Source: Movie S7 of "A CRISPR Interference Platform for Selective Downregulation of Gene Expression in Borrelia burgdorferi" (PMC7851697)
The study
The authors build an IPTG-inducible dCas9 system (CRISPRi) for the Lyme disease spirochete B. burgdorferi and test it by targeting motility, cell shape and division genes, including flaB, which encodes flagellin, the major structural component of the periplasmic flagella.

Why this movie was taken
It is one of a set of movies comparing live cells with and without CRISPRi targeting flaB. The strain here is most likely CJW_Bb313, which carries inducible dcas9 and a constitutively expressed guide RNA against flaB on one shuttle vector, after 2 days in 0.1 mM IPTG. The images appear to be darkfield with inverted contrast (40x objective), so cells look dark on a pale background; there is no fluorescent marker. Single panel. The printed clock runs from 00.000 to 19.800, apparently in seconds, over 100 frames (about 0.2 s per frame). The length of the black scale bar is not stated in the available text.

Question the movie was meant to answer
What shape do the cells have, and do they move, and if so how, under this treatment?

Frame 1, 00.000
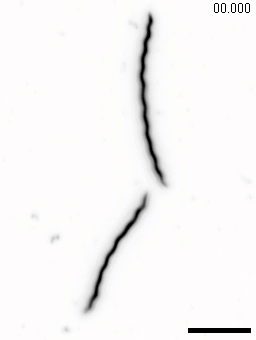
Each of these two long, slender cells is a *B. burgdorferi* spirochete, whose peptidoglycan-bearing cell cylinder lies beneath an outer membrane. From other work, bundles of flagella anchored near both poles wrap the cylinder within the periplasm. The elastic ribbons bend the cell into a flat wave, and their motors drive waves along it for swimming. Flagellin (FlaB) is therefore needed for both shape and movement, and cells lacking it are rod-shaped and non-motile. Here dCas9, guided to *flaB*, should block its transcription without cutting DNA. Filaments already built must still be lost or diluted by growth and division, which is why a two-day induction makes sense.

Both cells are nearly straight, each with a broad, gentle curve. Small, fairly regular undulations persist, clearer in the upper cell, so they are not perfectly smooth rods. That fits substantial flagellar depletion, perhaps with some filament remaining. However, a flat wave seen partly edge-on would also look shallow, and low undulations could come from the cell body itself. Neither body shows an obvious division constriction. One still frame cannot show whether the motors are turning; the next frames must distinguish travelling waves and swimming from passive drift or rocking.

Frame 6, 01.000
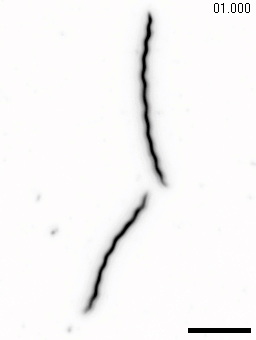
Neither spirochete swims during this second. Both cells keep their poles in place, and the small undulations stay at the same positions along the body instead of travelling from pole to pole. The middle of each body shifts only very slightly sideways, which thermal bending of a long, flexible cell could explain without motor work. Nearby specks jiggle and wander, so the surrounding fluid is not set solid and the cells are not held by a gel.

A fast wave sampled every 0.2 s could seem frozen if its frequency matched. In another movie of this set, however, a swimming cell beats fast enough to smear into overlapping images at this frame rate, whereas the ripples here stay crisp in every frame. The match would also have to hold in both cells, and neither is displaced. The fixed ripples therefore look like static body shape and not a driven wave, fitting too little flagellar filament to transmit motor torque. Attachment to the glass or paused motors could still explain one quiet second.

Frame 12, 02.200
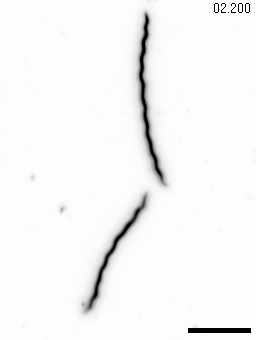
Neither spirochete swims, and neither sends a wave along its body. In the upper cell the ripples keep the same spacing and positions while the pole farther from its neighbour swings slightly sideways, mostly within the first 0.4 s, and then only jitters. The pole near the lower cell stays put. This looks like passive bending of a flexible rod, not a beat, which would make the ripples themselves move. The lower cell holds both its position and its fixed shallow bends.

Several suspended specks now drift the same way, and one comes to rest close to the lower cell's far pole. Neither cell drifts with them, so a weak flow probably passes cells partly held to the glass, which strengthens the attachment explanation for their lack of displacement. Attachment alone would not readily stop bending, though: a tethered cell with working flagella should still writhe. The missing wave, more than the missing travel, therefore fits FlaB depletion, although paused motors remain possible.

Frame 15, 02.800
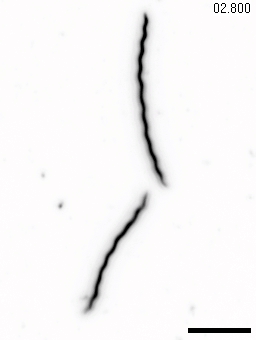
Neither spirochete swims or beats. The upper cell only bows a little more: its middle shifts sideways away from the concave side, mostly by 02.600, then holds. The pole near its neighbour stays put and the far pole barely moves. Its ripples ride along without changing spacing or sliding toward either pole, so the whole rod is flexing and no wave is being driven through it. Thermal bending probably suffices, since one small, unrepeated displacement shows no rhythm that would suggest motor work. The lower cell keeps its shape and position.

The nearby specks now move in different directions, and the one that I said had come to rest by the lower cell's far pole has shifted along its side. That weakens my case for a steady flow, and with it for attachment: long cells diffuse far more slowly than specks and could stay nearly in place unattached. The persistent ripples still fit static body shape or residual filament, with no sign of effective flagellar drive.

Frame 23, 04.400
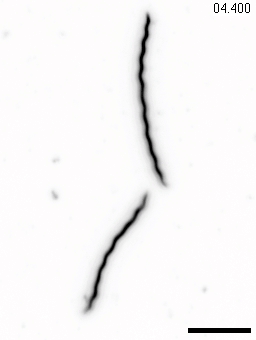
The upper spirochete only flexes, and neither cell swims. The upper cell's middle shifts slightly toward its concave side by 03.400, returns by 03.800 and shifts again by 04.400, while its far pole moves a little the same way. Its near pole stays put. This partly undoes the earlier bowing, as expected if thermal forces are wavering an elastic rod. Two tiny reversals are too few to show a motor-driven rhythm. The lower cell's middle moves by a similar amount, but toward its convex side, late in the interval.

The ripples keep their order, spacing and positions through this bending, so no wave travels along the body. They also argue against the cell rolling on its long axis, which should shift or reshape the projected ripples whether they are helical or planar. So thin a cell might roll thermally if free, so light contact with the glass remains plausible, although its curvature would also resist rolling. Most of the clear specks drift toward the upper cell's far pole, which brings a weak flow back into consideration, yet neither cell goes with it. Both cells still behave as if too little FlaB filament remains to transmit torque; paused motors remain possible.

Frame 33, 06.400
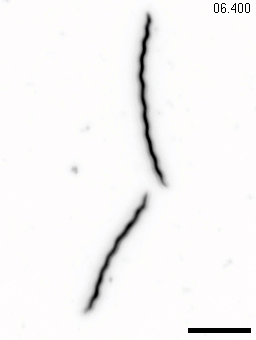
The lower spirochete now flexes more strongly, but still shows no swimming stroke. Its middle wavers, bowing a little deeper by 05.800, then shifts toward the concave side and flattens the broad curve, while both poles stay put and its shallow bends keep their order and spacing along the body. One such shift with no travelling wave looks like an elastic rod bending passively, perhaps thermally or as a weak contact with the glass slips. The middle also looks softer at 06.400, probably because it was moving during the exposure. The upper cell barely changes overall.

Well-separated specks on both sides of the cells keep drifting the same way through these two seconds, so weak flow is a better description than the scattered motion at 02.800 suggested. Neither cell is carried along, which again favours partial attachment, probably near the poles in the lower cell, whose middle can move. Held cells that bend only passively still fit flagellar filaments too depleted of FlaB to drive a wave, though paused motors are not excluded.

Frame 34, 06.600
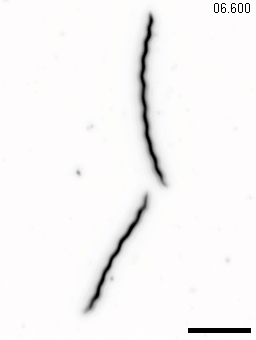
The lower spirochete gives way abruptly, without a stroke. Its middle moves further toward the concave side in this 0.2 s, by about a fifth of a ripple spacing and its largest step so far, leaving the cell almost straight, while both poles and the sharp bend near its upper pole stay put. The upper cell's far pole swings the same way, carrying the adjoining part of the body with it, while its near pole holds. In both cells the ripples ride along in the same order and spacing, so neither drives a wave.

Several free specks also drift in this direction, though not all of them do. Weak flow pushing on the unattached stretches therefore now explains the bending better than the thermal motion I favoured at 06.400, since thermal bending need not match between cells; the suddenness in the lower cell also suggests that a contact with the glass may have slipped. Its middle is crisp again, and the soft image at 06.400 lay between the old position and this one, so the cell was moving during that exposure. Compliance to outside forces without a stroke fits FlaB depletion, but paused motors would look similar over so short a time.

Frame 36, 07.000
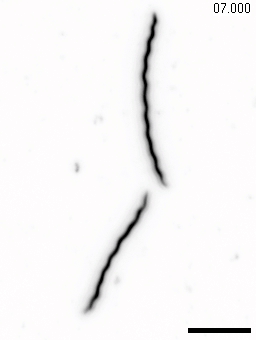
The two spirochetes now bend in opposite senses, and neither beats. The upper cell's far pole keeps swinging toward its concave side, mostly after 06.800, with the displacement fading along the body to nothing at its near pole. In the same 0.2 s the lower cell's middle moves slightly back toward its former convex side, restoring some of its broad curve, while both its poles hold. Ripples keep their order and spacing in both, so no wave travels along either body.

Several free specks still drift the way the upper cell swings, though others do not. Weak flow can therefore explain the upper cell but not the lower cell's return, so my 06.600 account of flow bending both cells was too simple. The lower cell is probably relaxing elastically toward its resting curve, or wavering thermally. A cell cylinder that yields and partly springs back without a stroke fits too little FlaB filament to drive it, though paused motors remain possible.

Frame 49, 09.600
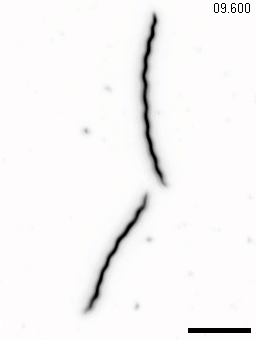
The lower spirochete regains only about half of its earlier bow, and neither cell swims or beats. Its middle eases back, flattens again by 08.800 almost to its 06.600 shape, then shifts toward its convex side by 09.400, while both poles and its ripples hold their places along the body. Well-separated free specks meanwhile drift steadily past both cells, and the last shift runs against the sideways part of that drift. Flow is therefore a poor explanation for the return; elastic recoil of the cell cylinder, with thermal wavering, is more likely. The incomplete recovery suggests the cell may now be held a little differently.

The upper cell barely changes even though the drift continues, so flow either has already bent it to a balance point or mattered less to its swing than I suggested at 07.000. Both cells resist being carried along, which strengthens partial attachment to the glass. After nearly ten seconds without a wave in either cell, a shared motor pause becomes less likely: the swimming cell in another movie of this set holds still for only about a second at a time, and keeps a deep flat wave while it does. FlaB depletion fits better, though these cells alone cannot prove it.

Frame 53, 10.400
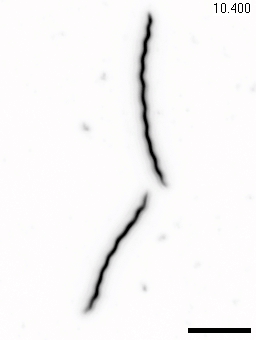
The upper spirochete now swings back, its far pole moving toward the convex side and opening out the broad curve, while neither cell swims or beats. The displacement builds gradually over the whole 0.8 s and fades along the body to nothing at the pole next to its neighbour. The ripples are carried along in the same order and spacing, so the cell cylinder is pivoting and bending as one rod without a travelling wave. A slow swing about a fixed end suits a pole stuck to the glass.

This undoes most of the swing that brought the far pole inward by 07.000. Nearby specks still drift, but mostly along the cell's length, with sideways components that differ between the two cells, so flow may help without being the whole cause. Elastic recoil or thermal wavering is as likely, and the balance point against flow I suggested at 09.600 now looks doubtful. The lower cell holds its partly recovered curve. Passive flexing without a stroke remains what FlaB depletion predicts.

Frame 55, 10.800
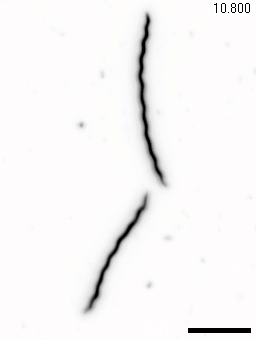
The upper spirochete keeps swinging about its held end without swimming or beating. Its far pole continues toward the convex side in both 0.2 s steps, opening the broad curve further, and the shift fades along the body to nothing at the pole next to its neighbour. The ripples travel with the cell cylinder in the same order and spacing, so no wave is being driven.

The lower cell's middle shifts very slightly the opposite way, toward its concave side, between fixed poles. The clearest specks beside the upper cell drift in the direction of its swing, and those beside the lower cell drift in the direction of its shift, on top of a shared drift along the cells' length. Uneven flow past partly held cells therefore deserves more weight than I gave it at 10.400, although a few jiggling specks cannot exclude recoil or thermal wavering. Either way, the bodies yield passively, as expected if FlaB depletion has left too little filament to transmit motor torque.

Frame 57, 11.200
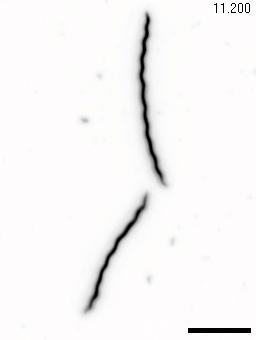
The upper spirochete stops swinging and bows instead, and neither cell swims or beats. Its middle shifts slightly toward the concave side, mostly after 11.000, flattening the broad curve while both poles hold. The ripples move with the cell cylinder and keep their order and spacing. The lower cell's middle eases very slightly back toward its convex side, about undoing its last shift.

Switching from a swing of one pole to a bow between still poles is what independent thermal bending modes of an elastic rod could produce; a flagellar stroke should instead move the ripples along the body. Free specks now scatter: the two clearest beside the upper cell move in opposite sideways directions, and those beside the lower cell also disagree. That weakens the uneven-flow explanation I favoured at 10.800, so thermal wavering or recoil is more likely here. The missing wave still fits FlaB depletion.

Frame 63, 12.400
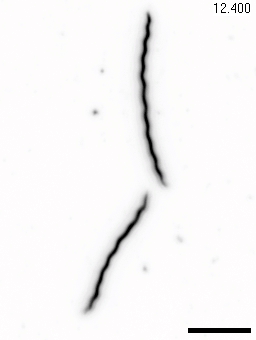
Both spirochetes flex very slightly toward their concave sides, and neither swims or beats. The middle of each cell shifts first, by a small fraction of a ripple spacing and mostly before 11.800, between fixed poles in the lower cell. The upper cell's far pole follows only after 12.000, while its near pole holds. The ripples keep their order and spacing, so no wave is being driven along either cell cylinder.

Most of the clear specks drift sideways in the same direction as the cells, and also along the cells' length toward the upper cell's far pole, though one beside the lower cell goes the opposite way sideways. Weak flow may therefore contribute again, but shifts this small could equally be thermal bending, so I would not choose between them. That neither cell is carried along with the drift still favours partial attachment. More than twelve seconds without a stroke in either cell further weakens a shared motor pause and fits FlaB depletion.

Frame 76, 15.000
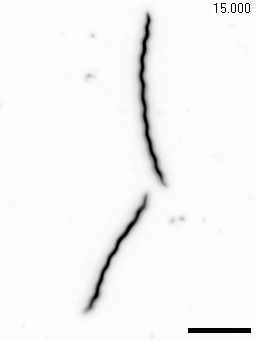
Both spirochetes only waver, with no swimming or beating. The upper cell's middle bows back very slightly toward its convex side, mostly by 12.800, roughly undoing its last shift, then wavers about that place. The lower cell's middle eases toward its concave side by 14.000 and mostly returns by 15.000, between still poles. Both movements are small enough to be thermal. The ripples keep their places along both bodies.

The clearest free specks, on both sides of the pair, meanwhile drift toward the upper cell's far pole, some by about a fifth of that cell's length or more. The largest also changes outline repeatedly, probably as it tumbles. Unattached cells should be carried along in such fluid, so the idea from 02.800 that they might simply diffuse too slowly to move now looks unlikely. A few faint specks stay fixed and may be stuck to the same glass. Attachment thus accounts for the lack of travel, while the absent wave over 15 seconds remains the better evidence that FlaB depletion has disabled the flagella.

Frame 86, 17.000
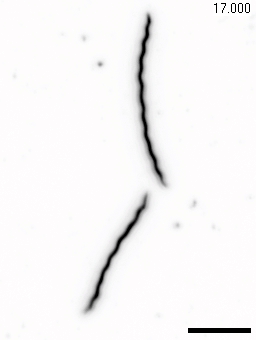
The upper spirochete bows a little deeper, and neither cell swims or beats. Its middle shifts slightly toward the convex side, mostly between 15.400 and 16.200, then roughly holds, while its far pole only wavers and its near pole stays in place. The ripples keep their order and spacing along the displaced cylinder, so this is again bending of the whole rod, as at 02.800, with no wave sent between the poles. The lower cell's middle wavers by about as little and ends where it began.

The clearest specks beside the middle of the upper cell and beside the junction of the two cells move against the sideways direction of this bow, while another near the far pole moves with it. The more uniform drift seen up to 15.000 has thus broken up, and flow poorly explains this bend; thermal wavering of an elastic cell between weakly held ends is more likely. Such bends recur at irregular intervals and reverse without rhythm, unlike a motor-driven stroke, which continues to fit loss of effective flagellar filament after *flaB* repression.

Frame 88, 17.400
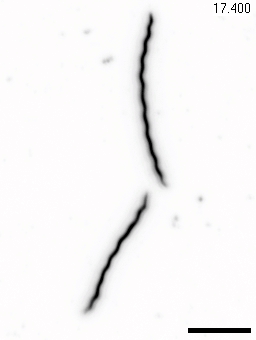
The upper spirochete swings about its held end again, without swimming or beating. Its far pole moves toward the concave side over both 0.2 s steps, while the middle follows mostly after 17.200. The shift fades to nothing at the pole near its neighbour. The ripples ride along in the same order and spacing, so the cell cylinder is pivoting and flexing as one elastic rod with no travelling wave. This partly reverses the bow gained by 16.000. The lower cell's middle also shifts very slightly toward its concave side, between fixed poles.

The two clearest specks on the convex side of the upper cell move in the direction of the swing, but specks elsewhere disagree. Local flow may therefore help, though thermal wavering or recoil would also suffice. Movement spreading from a loose pole could superficially resemble the start of a stroke, but the unmoving ripple pattern argues against motor drive and still fits FlaB depletion.

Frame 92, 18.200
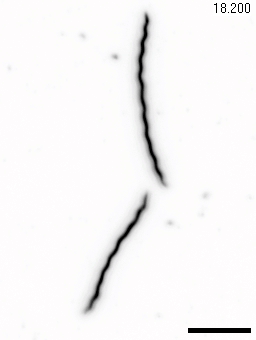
The upper spirochete swings back about its held end, and still neither cell swims or beats. Its far pole barely moves until 17.600, then travels steadily toward the convex side through 18.200, opening the broad curve. The shift shrinks along the body, is small at the middle and vanishes at the pole next to its neighbour. Ripples ride along with unchanged order and spacing, so the cell cylinder pivots and flexes without a travelling wave. The lower cell shows at most a trace of movement toward its convex side.

This reverses the direction of the 17.400 swing. The large speck beside the upper cell's convex side moves toward the cell, against the swing, a smaller one nearer the far pole moves with it, and two beside the lower cell move apart. That weakens the local flow I allowed for at 17.400; elastic recoil or thermal wavering of a rod held at one end is more likely. Such back-and-forth without a moving ripple pattern remains consistent with FlaB depletion.

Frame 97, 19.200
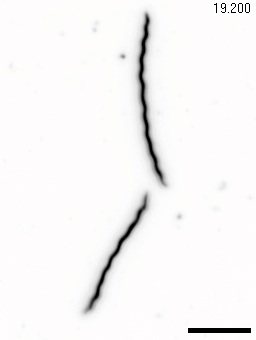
The lower spirochete gives way sideways again, with no swimming or beating in either cell. After easing slightly the other way by 18.600, its middle shifts toward the concave side by 19.000, flattening its broad curve while both poles hold. The shallow bends keep their order, spacing and depth, so the cell bends without rolling and no wave travels toward a pole. The upper cell's middle moves very slightly the same way, at the limit of what can be distinguished from wavering.

The clear free specks on both sides of the pair now drift together in this sideways direction and toward the upper cell's far pole, while several faint specks stay fixed, so the fluid is moving past the glass. Flow, which I played down at 18.200, is therefore a plausible push here, though thermal bending would also suffice. Partly held cells that yield without a stroke still fit FlaB depletion.

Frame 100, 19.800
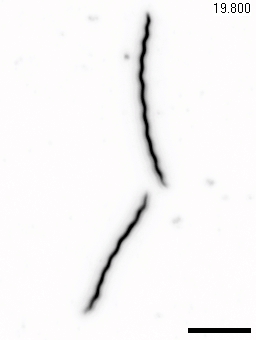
Both spirochetes end the movie flexing passively, without swimming or beating. The lower cell's middle eases back toward its convex side, regaining some broad curve between still poles, while the upper cell's far pole swings very slightly toward its concave side. Ripples hold their order and spacing in both cells. The clearest free specks now move in opposite sideways directions on the two sides of the pair, and the one beside the upper cell partly reverses. The shared flow I allowed for at 19.200 is therefore less convincing than elastic recoil or thermal wavering, although local currents could contribute.

Over nearly 20 seconds these cells stay long and nearly straight, with low, fixed undulations, and only bend or pivot about held poles. That is what depletion of FlaB should produce: too little filament to impose a full flat wave or transmit motor torque. The residual ripples may mean some filament remains. Two partly attached cells cannot establish the cause without comparable cells lacking *flaB* repression.

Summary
*B. burgdorferi* normally swims because motors near both poles turn periplasmic flagella wrapped around the cell cylinder. The same FlaB-built filaments bend the cylinder into a flat wave, and *flaB* mutants are rod-shaped and non-motile (PMC5595309). dCas9 guided to *flaB* should block new flagellin synthesis, so growth and division dilute the old filament over two days.

From 00.000 to 19.800, two long, nearly straight cells keep low, fixed ripples and never swim or send a wave between poles. They only flex. The lower cell's middle flattens abruptly between 06.000 and 06.600, regains only about half of its earlier bow by 09.400, then flattens slightly and eases back again between 18.600 and 19.800. The upper cell pivots about the pole near its neighbour: its far pole swings toward the concave side between 06.400 and 07.400, stays there until about 09.400, returns by 10.800, and makes a smaller swing to and fro from 17.000 to 18.200. Free specks drift past, on the whole toward that far pole, without carrying either cell, so both are probably partly stuck to the glass. Elastic recoil, thermal bending, slipping contacts and weak local flow can explain these movements without motor work.

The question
The cells are long, slender, gently curved and nearly straight, with shallow ripples instead of a deep flat wave. They do not swim; they flex and pivot passively. The movie answers this clearly for these two cells. Frames 00.000, 06.600, 09.000, 10.400, 17.000 and 19.800 show the same ripples at the same places along each body, even though the upper cell's free pole moves by about half a ripple spacing.

It answers only partly whether FlaB depletion is responsible. Attachment could prevent travel, but should not abolish beating: in another movie of this study a long cell that stays in place still flips its body over and over, and its ripples invert each time. Frozen sampling of a fast wave is unlikely, because a cell swimming at the same frame rate smears while the ripples here stay crisp. A motor pause is also a poor fit, since that swimmer holds still for only about a second and keeps a deep wave. The treatments in those movies were not identified here, so labelled uninduced or non-targeting controls and more cells are still needed.

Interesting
1. The cells keep regular ripples, about 0.3 of the scale bar apart, instead of being smooth rods. Cells with a beating pole or a rolling body in other movies of the set carry ripples of nearly the same spacing, whereas one kinked cell, drifting freely, is almost smooth. Residual filament is therefore a reasonable guess, but the cylinder may have its own shape. I am sure of the ripples, not the cause. Cryo-electron tomography and FlaB blots over the induction, compared with a *flaB* null, would test this.

2. The upper cell pivots about one pole, and the lower cell bends between two still poles. Adhesion may concentrate near the ends, and the lower cell's sudden, only partly reversed flattening could be a contact slipping. I am moderately sure of partial attachment, less of polar adhesins or slipping. Compare passivated glass, controlled flow and adhesin labelling.

3. The two cells lie almost end to end, with tapered poles facing across a small gap, and are about 2.7 and 2.0 scale bars long, against 1.3 for the swimming cell in the same study. They could be sisters that grew long and separated late; flagellar motility is thought to help dividing *B. burgdorferi* come apart, and a mutant with fewer and shorter filaments makes longer, conjoined cells (PMC11607428). Chance settling is equally plausible, so my confidence is low. Tracking divisions, and measuring how long induced and control cells are and how often they lie end to end, would test this.

